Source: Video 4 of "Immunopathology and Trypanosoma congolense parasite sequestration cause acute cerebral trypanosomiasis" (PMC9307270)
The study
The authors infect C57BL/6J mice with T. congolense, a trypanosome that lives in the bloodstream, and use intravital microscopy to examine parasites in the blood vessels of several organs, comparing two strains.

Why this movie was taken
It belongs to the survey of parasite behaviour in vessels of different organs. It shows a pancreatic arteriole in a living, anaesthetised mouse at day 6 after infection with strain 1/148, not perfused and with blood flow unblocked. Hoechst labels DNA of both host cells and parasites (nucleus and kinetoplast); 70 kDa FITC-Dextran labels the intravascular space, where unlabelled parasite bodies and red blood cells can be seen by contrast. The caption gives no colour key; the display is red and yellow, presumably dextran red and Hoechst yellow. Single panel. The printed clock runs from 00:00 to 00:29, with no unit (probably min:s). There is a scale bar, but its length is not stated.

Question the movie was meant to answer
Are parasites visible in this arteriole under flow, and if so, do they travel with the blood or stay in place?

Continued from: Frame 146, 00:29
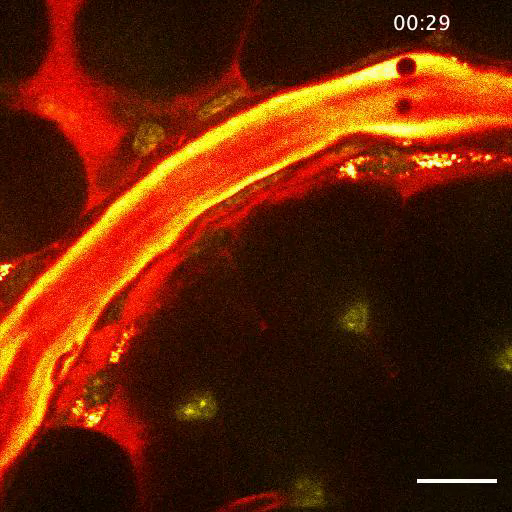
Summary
The arteriole carries dextran-filled plasma and unresolved red cells past acini throughout the movie. Its lengthwise streaks are redrawn about once per second, at every new scan from 00:00 to 00:29, as expected of fast flow. The bright wall line and bands lie on the dextran intensity scale, so they are best read as cell-poor plasma along the wall rather than a Hoechst-stained or separately labelled wall layer. The section returns to similar depths: 00:00 matches 00:20, and 00:07 resembles 00:29, judging by nuclei and granules. Wall bands and dextran areas change with depth, so the movie does not show constriction or sudden leakage.

Three wall-associated sites persist. Two round, dextran-poor bodies hold the bend without changing shape. A slender body farther along passes through hooks, an S and long loops from 00:03 to 00:13 and from 00:24 to 00:29, always at one stretch of wall. Between 00:03 and 00:07 and again after 00:24 it changes shape while nearby tissue stays nearly the same, and the round bodies change less, so a flexing, tethered cell fits better than a fixed fold.

The DNA spots lie at the same site. A compact spot with a fainter, softer partner is already present at 00:00. At 00:20, in nearly the same section, a similar pair has moved about three spot widths, while host nuclei have barely moved. A mobile but retained cell fits better than an endothelial nucleus, although these may be different cells.

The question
This movie answers the question largely for one cell. At least one probable parasite is present and stays at the wall rather than travelling with blood. Three findings coincide: a slender, bending, dextran-excluding body; a compact Hoechst spot retained at 00:00–00:02 and 00:16–00:23; and a softer partner about a third of an acinar nucleus length away in most of those scans, as expected of kinetoplast and nucleus. In the same study's brain movie of tethered parasites (Video 7), the cells appear as the same slender, hooked, dextran-excluding bodies. I saw no flagellum, and body and DNA pair were mostly seen at different depths, so identity is probable rather than proven. The one-second scans and depth changes prevent me from scoring swimming. The round bodies show retention clearly, but are too broad to match the slender body in cross-section and contain no DNA signal. No freely carried parasite is resolvable, which does not exclude them under fast flow.

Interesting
1. The round bodies at the bend keep nearly the same size and place from 00:03 to 00:29 whenever the section reaches them. They displace bright near-wall plasma, so they could be adherent red cells or platelet clumps, or rounded wall protrusions. I am undecided: their constancy suggests wall, but the inner one can be surrounded by plasma. Endothelial, platelet and red-cell labels, with fast depth stacks in infected and uninfected mice, would separate these.

2. Bright granules cluster around perivascular nuclei at 00:07 and 00:29. Macrophages may have taken up leaked dextran. I am moderately confident, but autofluorescence could look similar. Macrophage labelling and imaging before dextran injection would test this.

3. Broad dextran areas lie between acini without red-cell shadows. Infection may have made vessels leaky, although small vessels or normal leakage of 70 kDa dextran remain possible. My confidence is low to moderate. An endothelial label, larger dextrans and uninfected controls imaged at equal times after injection would help.

